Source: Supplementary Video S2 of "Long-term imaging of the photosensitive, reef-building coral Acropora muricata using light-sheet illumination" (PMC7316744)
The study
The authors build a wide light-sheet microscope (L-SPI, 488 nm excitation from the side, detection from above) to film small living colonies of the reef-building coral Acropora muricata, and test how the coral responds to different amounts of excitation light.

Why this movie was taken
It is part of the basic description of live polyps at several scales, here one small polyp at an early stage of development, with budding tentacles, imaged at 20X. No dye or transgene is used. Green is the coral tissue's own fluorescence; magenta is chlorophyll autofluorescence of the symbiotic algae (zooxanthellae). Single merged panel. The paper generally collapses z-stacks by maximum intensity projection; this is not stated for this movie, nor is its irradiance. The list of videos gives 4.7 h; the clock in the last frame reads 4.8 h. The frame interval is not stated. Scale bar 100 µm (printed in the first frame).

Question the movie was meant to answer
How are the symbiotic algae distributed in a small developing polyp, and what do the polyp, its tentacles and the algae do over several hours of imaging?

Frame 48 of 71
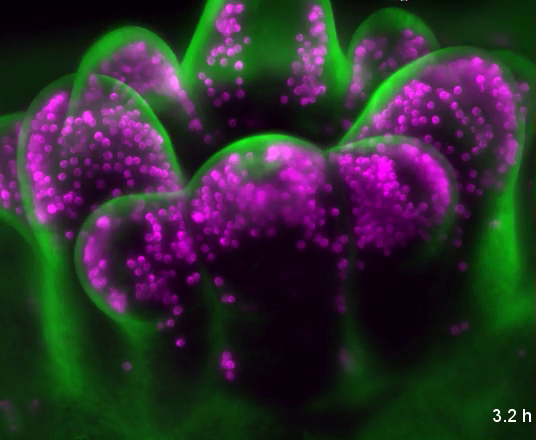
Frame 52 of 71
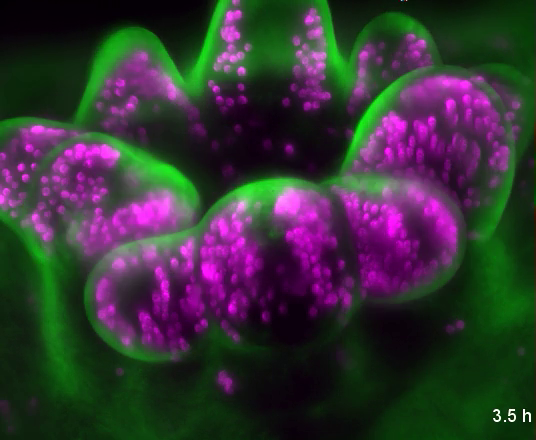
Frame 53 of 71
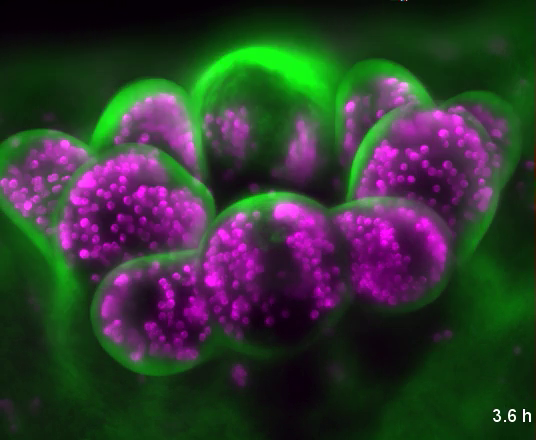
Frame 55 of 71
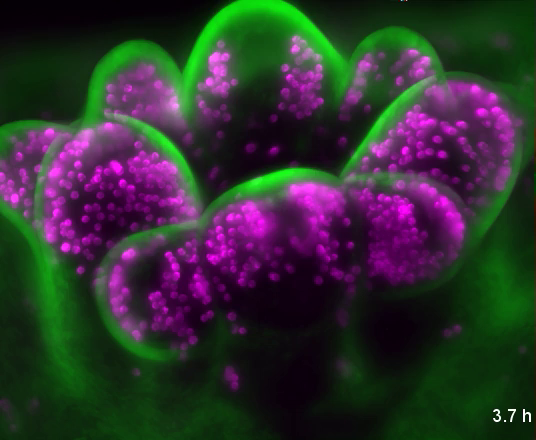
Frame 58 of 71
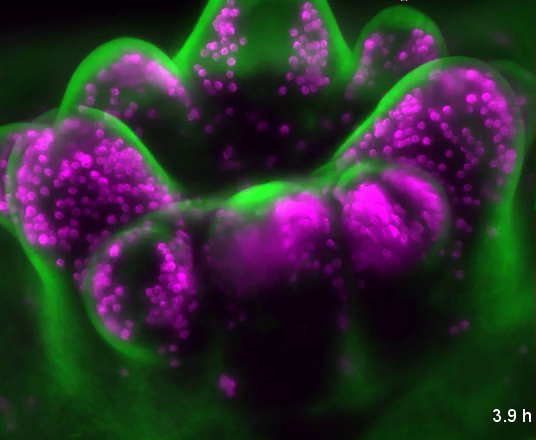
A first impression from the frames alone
After about 3.5 h the front and side buds stop regaining their earlier height while the rear buds still do. Seen in the frames: after earlier contractions the crown returned to or passed its previous height. In the last extended state (frame 67, 4.6 h) the tallest tip is out of view again and the rear left bud is close to its 3.2 h height, but by eye the front central and both large side buds stay roughly 40-50 µm below their 3.2 h positions. The left bud is the most affected and is a squat dome at the end. Inference: recovery became incomplete in some sectors, through rising muscle tone, loss of cavity fluid from those buds, cumulative light exposure or a daily state change. A slow tilt of the crown away from those buds would look similar. The summary's claim of reversible change mainly describes the first three hours.

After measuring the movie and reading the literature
Front of the coral polyp sinks, rear barely
Late in a five-hour film of one small coral polyp, the front and side tentacle buds end about 40 micrometres lower in the picture than before while the rear buds stay nearly as high, but the front buds were moved as whole units more than shortened, and only one of the two recoveries filmed shows this front-to-rear split.

A small coral polyp with budding tentacles is filmed obliquely for 4.8 h. The first reader saw front and side buds stop regaining their height after about 3.5 h while the rear buds still did.

Length in 3D and the hours after the film cannot be tested, and the broad claim fails one count: of the two recoveries after 3.3 h, only the second shows the split. In the first, at about 4.1 h, the front centre came back to within 8 µm and the right side to within 6 µm, while the rear left was 17 µm short.

The comparison of 3.2 h with 4.6 h does hold. All five front and side buds measured are lower, by roughly 35-55 µm; both rear buds measured lose 7 µm or less, one of them at the limit of the search range and the tallest out of frame. An algal spot at the base stays still, so it is not field drift. The decline begins at about 2-2.5 h, not 3.5 h, and the rear left bud shares it at a slower rate. Some of the earlier rise was the base moving up.

What moved? Matching the algal pattern of each front head from frame 49 to frame 67 shows all three displaced 30-35 px downward at 95-100% of their height, while the same test shows the two side buds compressed to 80% and 65%, the right one while bending. In neighbouring late frames the front heads are also 5-25% flatter. So the front is best described as carried down as a unit, by the column sinking or the crown leaning outward; the side buds shorten or are foreshortened. The tip polygon is larger at 4.6 h, weak support because it missed the early inflation. Which mechanism acts is inference.

Light stress is not favoured but not excluded: one base patch lost 21% of its green and two lost none, against 64% reported for strong light; this movie's irradiance is unstated. Of five other movies opened none shows the same sustained split, and only two could have: in S7 single tentacles shorten and re-extend, in S6 all tentacles round up.

The paper uses this movie only for algal distribution and plots expansion for other polyps. The nearest work opened is that paper itself; what is left as new is a bud-by-bud account of one polyp. Searches found no matching report. Polyp posture changes are ordinary, and the film stops before recovery could be seen. Low interest. The raw z-stacks and a longer recording would settle it.

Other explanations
1. Incomplete re-extension of individual buds (muscle tone, loss of cavity fluid), about 0.25 as the main account. For: 2 of 2 side buds compressed in the pattern match, left one a squat dome at the end, front heads 5-25% flatter in several late frames. Against: 3 of 3 front heads keep 95-100% of their height in frame 67 while 30-35 px lower. Foreshortening by tilt would give the same compression.

2. Cumulative light stress, about 0.1 as main cause (may overlap with 1). For: the paper shows retraction in strong blue light (S6). One base patch lost 21% of its green (47.7 to 37.8). Against: two other patches did not (51.0 to 51.2; 50.7 to 68.6), unlike the 64% loss in 3 h at 82.6 mW/cm². Not decisive: irradiance of S2 unstated, display scaled, tissue moves.

3. Stage drift or sample tilt, about 0.05. The base spot is steady after frame 48, but one spot cannot exclude tilt.

4. Chance timing of a single last episode, not exclusive: the split is in 1 of 2 recoveries and the film then stops, so 'stops regaining' is not established.

5. Daily state change: untestable; imaging was in daytime.

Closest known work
Nearest opened: PMC7316744 (source). Same species and method, whole-polyp expansion and light-driven retraction. Left as new: only the bud-by-bud description of this one movie.
PMC7287070 (Euphyllia ancora, opened at keyword passages): peptide-induced contraction of mouth, tentacles and polyps; induced, no one-sided recovery in the passages read.
PMC3089635 (not opened, abstract): many corals have daily polyp expansion and contraction; whole polyp.
PMC4088927 (not opened, abstract): Nematostella has separate tentacle and body-column muscle systems, which makes column-only lowering plausible.
Six searches of titles and abstracts gave no report of one-sided recovery in a coral polyp.

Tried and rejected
Threshold detection of the rear-right tip failed because the rear-central rim entered the window; replaced by path tracking. Automatic left-side track rejected after frame 43 (jumped to the bud behind). Phase-correlation drift rejected at bottom right (probably pinned by the burnt-in clock) and mid-bottom (erratic). Stalk spots less stable than the right base spot. Left horizon trace noisy. Pattern matching of the rear buds not used: scale fits of 0.6-0.8 occur with crests nearly unchanged, and one match jumps 78 px. S7 and S6 read by eye only.

